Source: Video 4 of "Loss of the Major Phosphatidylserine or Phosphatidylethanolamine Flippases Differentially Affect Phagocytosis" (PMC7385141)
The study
The authors film early Caenorhabditis elegans embryos to ask how flippases, which keep the lipids phosphatidylserine or phosphatidylethanolamine on the inner side of the plasma membrane, affect phagocytosis of cell debris and a cell corpse. One type of debris is the midbody remnant, released after cell division.

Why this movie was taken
It shows an embryo lacking the phosphatidylethanolamine flippase TAT-5 (tat-5 RNAi; the caption says "tat-5 mutants"). NMY-2::GFP, non-muscle myosin, labels midbody remnants (yellow); LifeAct::RFP labels F-actin (cyan). Left panel: both markers; right panel: same embryo, F-actin only. The yellow arrowhead marks the P0 midbody remnant, left by the first embryonic division. Wide-field microscopy, 3 planes projected (1.2 µm apart), room temperature. The printed clock (h:min:s) runs from 0 to about 24 min; stacks in the study were taken every 20 or 60 s, which one here is not stated. Playback 5 frames per second. Scale bar 10 µm.

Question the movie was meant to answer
In an embryo depleted of TAT-5, how is F-actin distributed around the P0 midbody remnant over time, and what happens to the remnant?

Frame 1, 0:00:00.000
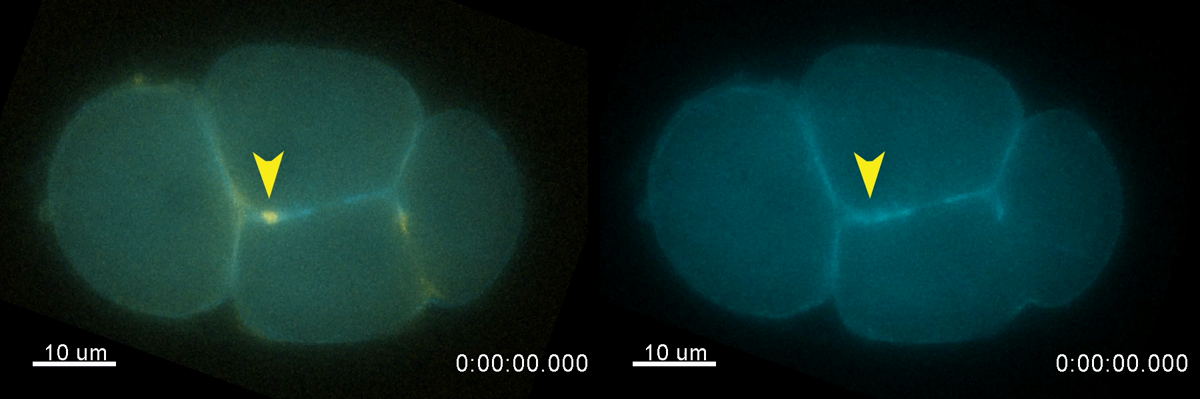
This C. elegans embryo is completing its four-cell stage: ABa is the rounded anterior cell, ABp lies dorsally behind it, and P1 is still pinching into EMS, which is ventral, and small posterior P2. P1's furrow has not closed, because the free ventral surface is still notched, F-actin lines only a short stub of new border near ABp, and NMY-2 marks the gap between them. When P0 divided, the cytokinetic bridge between AB and P1 was cut on both sides, which other work shows releases the midbody remnant outside the cells [PMC5087666]. EMS normally takes up this remnant [PMC6983721]: engulfment receptors signal through Rac to build F-actin, which pushes membrane around the cargo. The actin is later removed and the phagosome matures.

TAT-5 normally keeps phosphatidylethanolamine on the cytoplasmic leaflet. Without it, this lipid is exposed and cells are known to shed excess extracellular vesicles [PMC10082395], so the experiment asks whether remnant and neighbours can still carry out engulfment.

The remnant is not yet visibly internalised, because its compact NMY-2 spot still sits on the ABp–EMS contact, close to ABa. F-actin is enriched there, but as a band running along the contact past the remnant, without a distinct cup or ring. That could be early engulfment actin or the two apposed cortices, possibly with trapped vesicles; wide-field projection cannot separate these.

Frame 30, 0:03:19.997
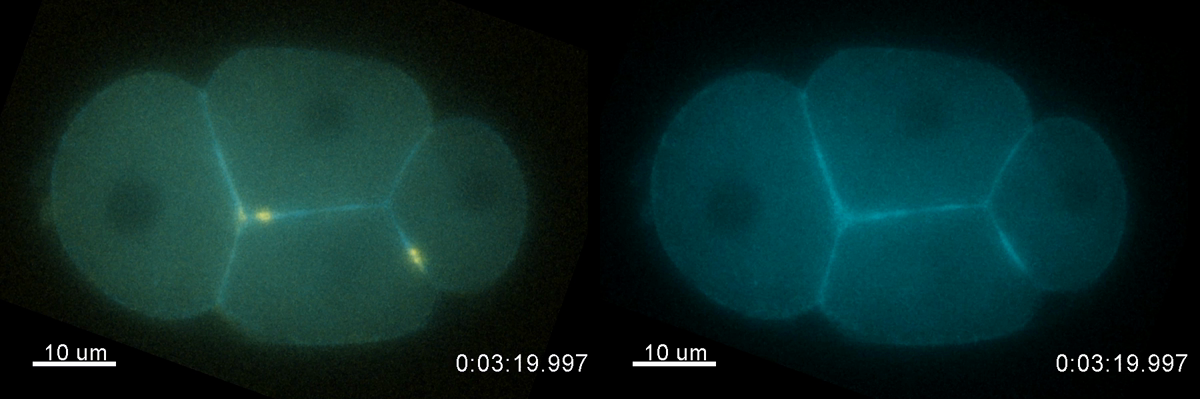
The embryo is finishing its second round of division and entering interphase, while the P0 remnant stays uninternalised. Between EMS and P2, the furrow meets within about 20 s and NMY-2 spreads across the new border; it then draws into a compact spot within about two minutes as F-actin comes to line the contact. This is probably ring closure and formation of the P1 midbody. Nuclei become visible as cytoplasmic fluorescence is excluded from them, clearly in ABa and ABp and then P2, fitting AB's earlier division.

A second, smaller NMY-2 spot condenses where ABa, ABp and EMS meet; it is probably the AB midbody. The P0 remnant remains about 2.7 µm from it on the ABp–EMS contact. F-actin there narrows from a thick band into a straighter line, with no resolved cup or ring. The narrowing probably reflects the cortices flattening together after division, although a thin engulfing extension could be hidden.

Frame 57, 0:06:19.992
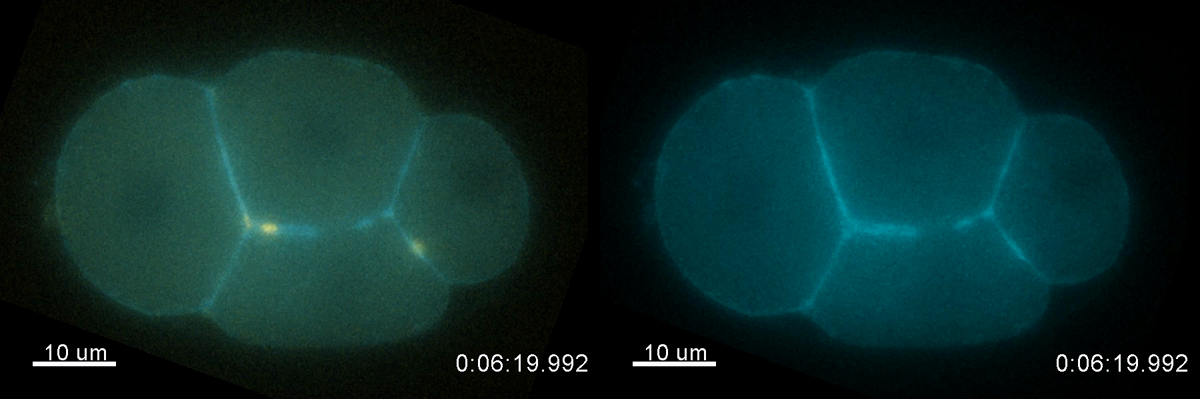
F-actin is reorganising on the ABp–EMS contact, but nothing shows that EMS has taken in the P0 remnant. The once nearly continuous line thins in its middle from about four minutes and then separates into two segments, one beside the remnant and a shorter one next to P2. The contact bows toward EMS as this happens, so the apposed cortices are probably redistributing their actin as the cells change shape. The middle could also have tilted out of the three imaged planes.

The segment beside the remnant thickens, yet at about 8 µm it reaches far beyond the NMY-2 spot, and it is about as bright as the brightest contacts elsewhere. That is poorly fitted to a cup around this cargo alone; it could be cortex, broad protrusion, or actin in vesicles trapped between the cells, which TAT-5 loss makes plausible. The remnant stays in place on the contact.

The P1 midbody loses NMY-2 contrast after about five minutes, while the remnant and the probable AB midbody keep theirs. ABa is probably approaching mitosis: its nucleus still excludes NMY-2 as strongly as before, but LifeAct exclusion weakens from about 15% to 6% below cytoplasm. A focus change alone should weaken both.

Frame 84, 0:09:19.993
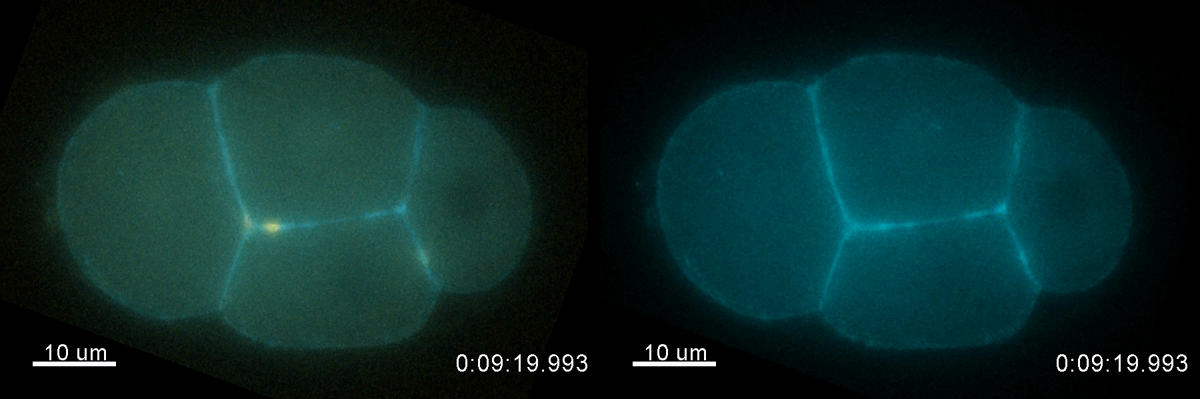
ABa and ABp are entering mitosis, and the P0 remnant is still not visibly internalised. At about 7:20 their nuclear regions stop excluding LifeAct and briefly hold it at or above cytoplasmic level while NMY-2 stays low; by 8:20 both regions blend into the cytoplasm. This is probably nuclear envelope breakdown, with small LifeAct entering before large myosin complexes. The EMS nucleus appears and then fades by 9:20, perhaps following next, while P2 keeps its nucleus, matching the known AB–EMS–P2 order. No furrow has formed.

The remnant passes AB mitotic entry without an actin burst. In a tat-1 embryo from the same study that does take up its remnant, LifeAct gathers into a compact spot on it, about five times as bright above cytoplasm as the brightest other contacts, as the AB nuclei begin to break down. Here F-actin at the remnant stays at about 0.9–1.2 times the brightest other contacts.

The ABp–EMS contact straightens and its F-actin rejoins into a thin, continuous line, probably as mitotic tension flattens it. The earlier gap was therefore temporary, whether from actin thinning or membrane tilting out of focus. The broad band thins too, which suits shared cortex better than a phagocytic cup. The NMY-2 spot stays within that line.

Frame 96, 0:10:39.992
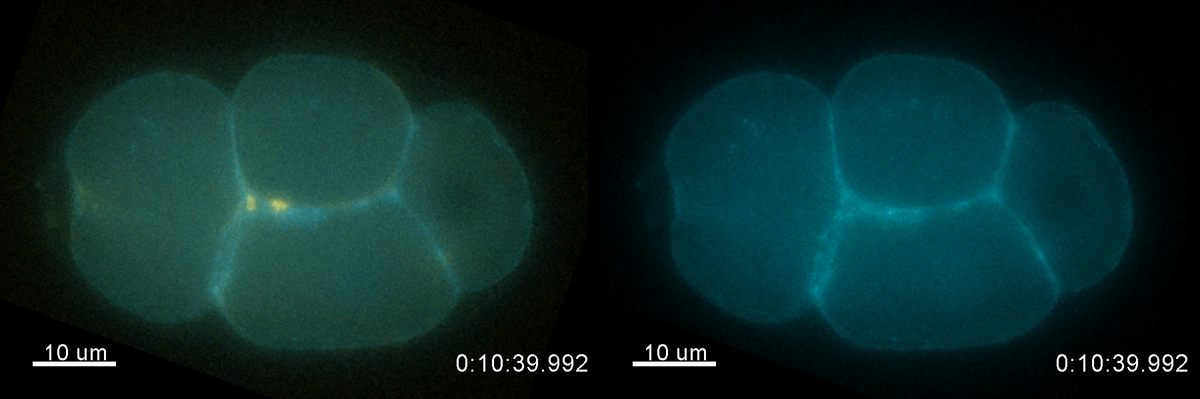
ABa is starting cytokinesis while EMS enters mitosis. ABa's body lengthens across the embryo, NMY-2 gathers at its free anterior surface from about 10:00, and by 10:39 that cortex folds inward. This is probably RhoA-driven furrowing at the spindle midzone, and it confirms that ABa was in mitosis. ABp rounds up and bulges toward EMS without a visible furrow; it may be at a similar stage with a spindle tilted out of the imaging plane. In EMS the nuclear region still has low NMY-2 at 9:40–10:20 but now holds LifeAct at cytoplasmic level or slightly above. That is the sign the AB nuclei showed about three minutes before ABa furrowed, so the EMS envelope is probably becoming permeable. P2's nucleus still excludes both markers.

The P0 remnant stays on the ABp–EMS contact. F-actin around it broadens again into a diffuse band, extending mainly along the contact and toward EMS. That could be EMS protrusive actin, but the ABa–EMS contact, away from the remnant, widens at the same time. Contacts tilting as the AB cells change shape, or cortical remodelling, therefore explain it at least as well. No closed cup or inward movement is visible.

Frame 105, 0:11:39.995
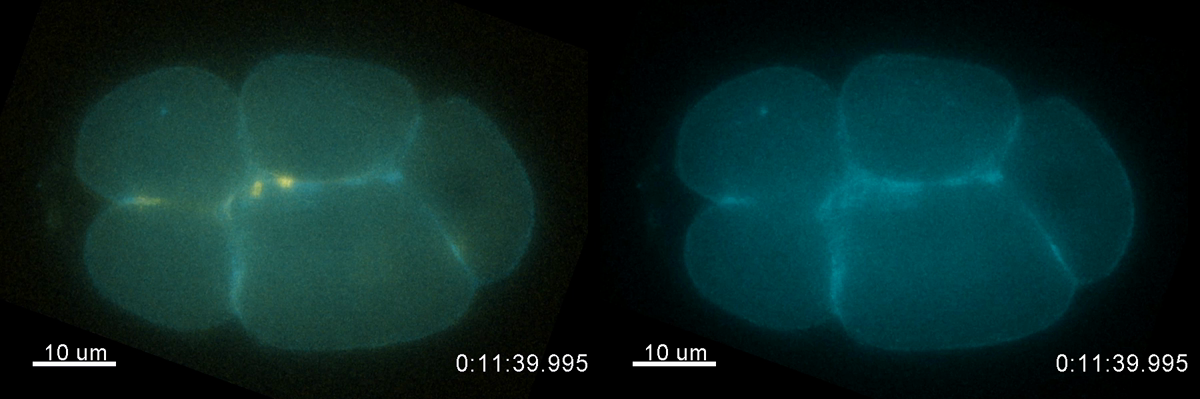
ABa's contractile ring is closing, mainly from its free anterior surface. The shallow fold deepens by roughly 10 µm in a minute, with NMY-2 concentrated at its advancing tip and F-actin lining the membrane behind it, consistent with actomyosin pulling the tip inward while the new daughter surfaces come together. On the opposite side, against EMS, ABa shows only a small curved NMY-2 and F-actin accumulation from 11:20. This side probably lags because the cortex is held by adhesion to its neighbour, and a faint NMY-2 trace now reaches toward it. ABp flattens and widens while EMS expands toward it, so ABp is probably dividing out of plane, though no furrow is visible.

The P0 remnant remains on the ABp–EMS contact, with the probable AB midbody beside it. F-actin spreads into a diffuse patch across both spots and the ABa–ABp–EMS junction. EMS protrusion or trapped vesicles could contribute, but the shifting, tilted contacts could also produce this broad signal. No cup closes around the remnant and it does not enter EMS.

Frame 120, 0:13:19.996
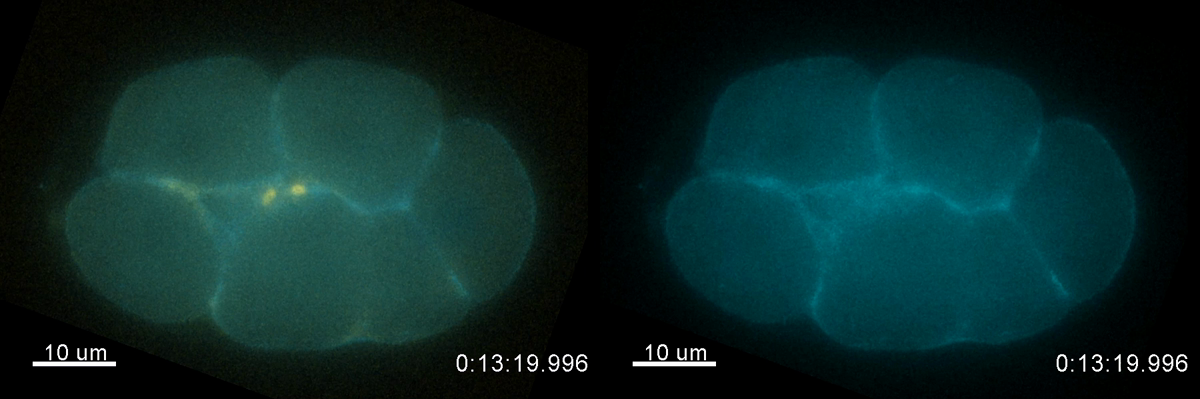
ABa's cleavage is nearly complete and EMS is starting its own. The NMY-2-rich furrow tip advances about 5 µm to the EMS border, then becomes fainter and more diffuse by 13:19, so the ring is probably near full closure. The daughters also slide in opposite directions: one moves 2 µm anteriorly, the other about 3 µm posteriorly with its ABp border. This resembles the skew of early AB-lineage divisions, driven by chiral actomyosin flow in other work [PMC7394549].

In EMS, NMY-2 lines the free ventral cortex by 13:00. At 13:19 that cortex is notched opposite a dip in the ABp contact, a furrow that should separate MS from E about three minutes after its nucleus admitted LifeAct. P2 has not furrowed but is probably entering mitosis, since LifeAct rises in its nucleus to cytoplasmic level between 12:20 and 13:19 while NMY-2 stays out.

The P0 remnant and probable AB midbody stay at the EMS border, now close to the junction of ABp with the posterior-moving ABa daughter. Diffuse F-actin fills the EMS wedge between ABa's daughters. It probably reflects tilted, remodelling cortex, though protrusion or vesicles remain possible; no cup forms, and uptake is not evident.

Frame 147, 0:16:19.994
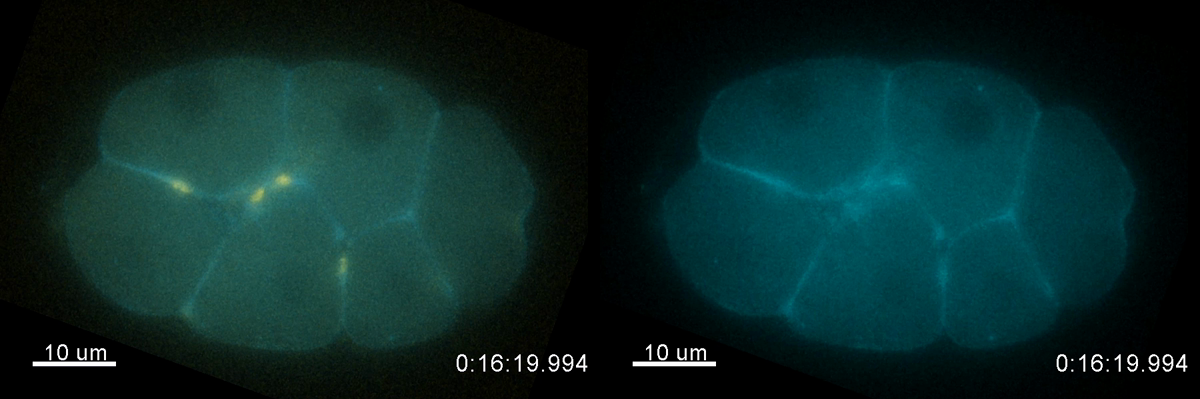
EMS has divided into MS and E. Its ventral notch deepens by 13:40, and by about 14:00 NMY-2 and F-actin span from the free surface to the ABp-side border, so ingression takes under a minute. NMY-2 then condenses over two minutes into a compact spot, probably the EMS midbody. Between ABa's daughters, diffuse NMY-2 likewise draws into a spot as their contact straightens, finishing ABa's cytokinesis. Nuclei reappear in the dorsal AB-derived cells; the one in the ABp position supports ABp having divided out of plane. By 16:19 P2's free posterior cortex is notched with faint NMY-2, probably its own furrow starting.

The P0 remnant and probable AB midbody, still about 3.5 µm apart, now lie along MS's border. The broad F-actin wedge shrinks as contacts sharpen, supporting tilted, remodelling cortex as its main source. Around 14:40–15:40 a dim pocket shows within it, anterior to the AB midbody, where ABa's daughters meet MS. Patchy F-actin persists around both spots, but it spreads along the border and its peak does not clearly exceed that of other contacts. It may be cortex, with trapped vesicles possible; no cup forms and neither spot moves clearly into MS. In other work uptake is normally finished by the six-cell stage [PMC10082395], so the remnant is already late.

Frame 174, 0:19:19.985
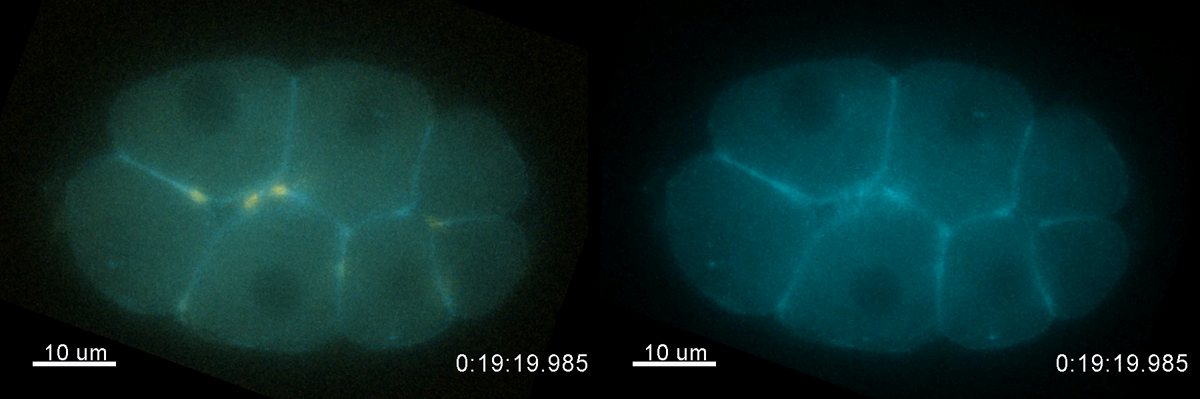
P2 has divided, probably giving C dorsally and the slightly smaller germline cell P3 ventrally. Its furrow cuts in from the free posterior cortex, and by 17:20 NMY-2 lines most of the new border, so ingression takes about a minute. NMY-2 then retreats inward along the border and condenses into a spot near its inner end by 19:19 as F-actin comes to line the contact, probably the P2 midbody. This should complete the eight-cell stage, with one AB-derived cell out of plane. The MS nucleus becomes clear and the EMS midbody loses NMY-2, fitting interphase.

The P0 remnant and probable AB midbody stay on MS's border with almost unchanged spacing. F-actin there partly resolves into two converging strands bounding the dim pocket, which reopens between ABa's own midbody and the AB midbody. The pocket lies about 8 µm from the P0 remnant and holds no NMY-2 spot, so it is more likely a gap between cells than a phagosome. F-actin persists here in interphase, so division-related remodelling alone explains it less well. It is not centred on the remnant and peaks at about the level of the brightest other contacts, so it does not show engulfment. Trapped vesicles, or the higher cortical F-actin reported in MS [PMC8484649], could supply it.

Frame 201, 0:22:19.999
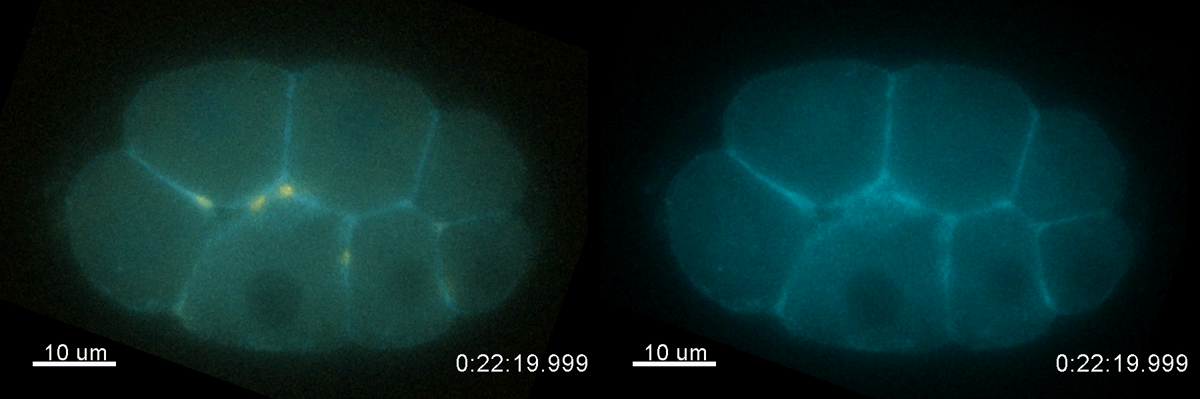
The AB-derived cells in view are probably heading into their next mitosis. In the two dorsal cells, nuclear LifeAct rises to cytoplasmic level by 22:00–22:19, the more anterior cell slightly first, while NMY-2 stays about 20% lower; this is the sign that preceded the last AB, EMS and P2 divisions. The more anterior cell's front edge also draws in as if rounding. MS keeps a clear nucleus and E's becomes distinct, so both remain in interphase, matching the known order. P2's midbody dims, whereas the EMS midbody is compact again at 22:19, so its earlier loss of NMY-2 was probably partly a focus effect.

The P0 remnant and probable AB midbody still sit on MS's border, about 3.7 µm apart. The pocket anterior to the AB midbody sharpens by 20:20 and persists at the meeting point of ABa's daughters and MS without any cargo, supporting a gap between cells. F-actin turns from separate strands into a diffuse wedge reaching into MS's side. Its brightest part runs along the cell borders past the remnant and stays about as bright as the brightest contacts elsewhere, which fits cortex or trapped vesicles better than actin built around this cargo. Uptake is still not evident.

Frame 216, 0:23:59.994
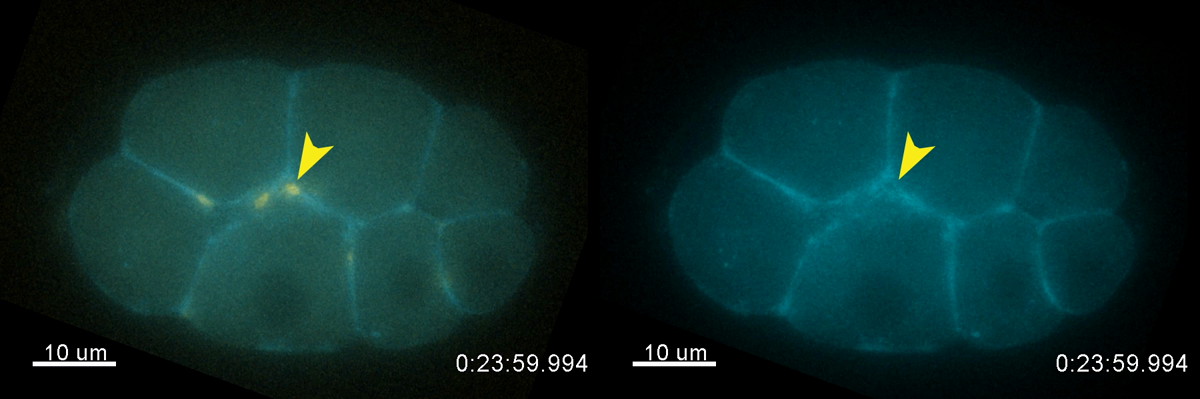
The P0 remnant is still not visibly engulfed after 24 minutes. The arrowhead confirms it as the more posterior of the paired NMY-2 spots, at the junction of ABa's posterior daughter, its dorsal neighbour and MS. The remnant and probable AB midbody shift about half a micrometre posteriorly with the end of the dorsal contact, keeping their spacing, so the junction is probably carrying them rather than MS drawing them in.

F-actin stays on MS's border as a diffuse wedge with ragged arms beyond the remnant, no brighter at its peak than about 1.1 times the brightest other contacts. No compact accumulation or cup has formed on the remnant. The lack of uptake therefore looks like a block at or before local actin assembly, as in ced-2 engulfment mutants, where actin also fails to gather on the remnant [PMC5087666]. Vesicles shed without TAT-5 might compete for the engulfing cells, but no vesicle marker tests this. Persisting NMY-2 is weak evidence by itself, since controls lose it only about 43 minutes after the four-cell stage [PMC5087666].

The AB nuclear patches blend into cytoplasm by about 23:00, supporting mitotic entry. MS and E nuclei still exclude both markers at 23:59, so these cells remain in interphase.

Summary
In the early embryo, cytokinesis cuts both sides of the intercellular bridge and releases a midbody remnant, which EMS normally engulfs with F-actin, as other work shows. This TAT-5-depleted embryo keeps dividing, but the P0 remnant never gathers its own F-actin accumulation and is never visibly taken up. At 0:00 the remnant sits on the ABp–EMS contact while P1 finishes cytokinesis. The AB cells enter mitosis at about 7:20–8:20, and ABa furrows from 10:00 to about 13:20, mainly from its free surface. EMS enters mitosis at about 9:40–10:40 and divides into MS and E by about 14:00; P2 divides by 17:20. The AB descendants probably re-enter mitosis near 23:00.

Around the remnant, F-actin thins to a line by 9:20, broadens into a patch during ABa's division and then persists as ragged arms and a diffuse wedge on MS's border. Contact remodelling probably explains much of the earlier change; MS cortex or trapped vesicles may supply what lasts into interphase. The remnant moves only with its cell junction. It also keeps its NMY-2, but controls keep theirs about 43 minutes after the four-cell stage [PMC5087666], longer than this movie.

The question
F-actin does not accumulate specifically around the P0 remnant, and the remnant is not internalised. The arrowheads at 0:00 and 23:59 mark a compact NMY-2 spot on a cell border, first ABp–EMS and finally MS's. F-actin at the spot is ordinary contact actin: a thick band (0:00), a thin line (9:19), a diffuse patch (11:39), then strands and a wedge (19:19, 23:59). Above cytoplasm it stays at about 0.8–1.5 times the brightest other contacts and often peaks beside the spot. In a tat-1 embryo from the same study that takes up its remnant, a compact F-actin spot reaches about five times the brightest other contacts within minutes and the remnant is then inside EMS. In controls from other work, actin likewise gathers before uptake [PMC5087666], which is normally complete by the six-cell stage [PMC10082395]. The result fits a block at or before local actin assembly better than stalled engulfment. Wide-field projection could still hide a thin cup, and without a matched control the movie alone cannot attribute the outcome to TAT-5 loss.

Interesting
First, the probable AB midbody also stays outside, about 2.5–2.7 µm from the P0 remnant before AB mitosis and 3.2–3.8 µm from 10:00 to the end, through several divisions. Both may be held at one adhesive or vesicle-filled site, with uptake failing for both. I am confident of the spacing, less of the cause. Tracking both in three dimensions, in control and TAT-5-depleted embryos with a membrane marker, would test this.

Second, a dim pocket shows at about 14:40–15:40 and again by 19:19, where ABa's daughters meet MS, anterior to the AB midbody and about 8 µm from the P0 remnant. It is probably an intercellular gap, perhaps kept open by shed vesicles or weakened adhesion. Confidence is moderate to low; a vesicle reporter, an adhesion marker or electron microscopy could identify it.

Third, LifeAct fills nuclear regions before NMY-2 does in AB (about 7:20), EMS (9:40–10:20), P2 (about 13:00) and the dorsal AB descendants (about 22:00), roughly three minutes before furrowing where a furrow is seen. The envelope may become permeable to small proteins first, or nuclear actin may assemble. Confidence in the order is high, in the cause moderate; inert fluorescent proteins of different sizes, imaged with a nuclear-envelope marker, would distinguish these.

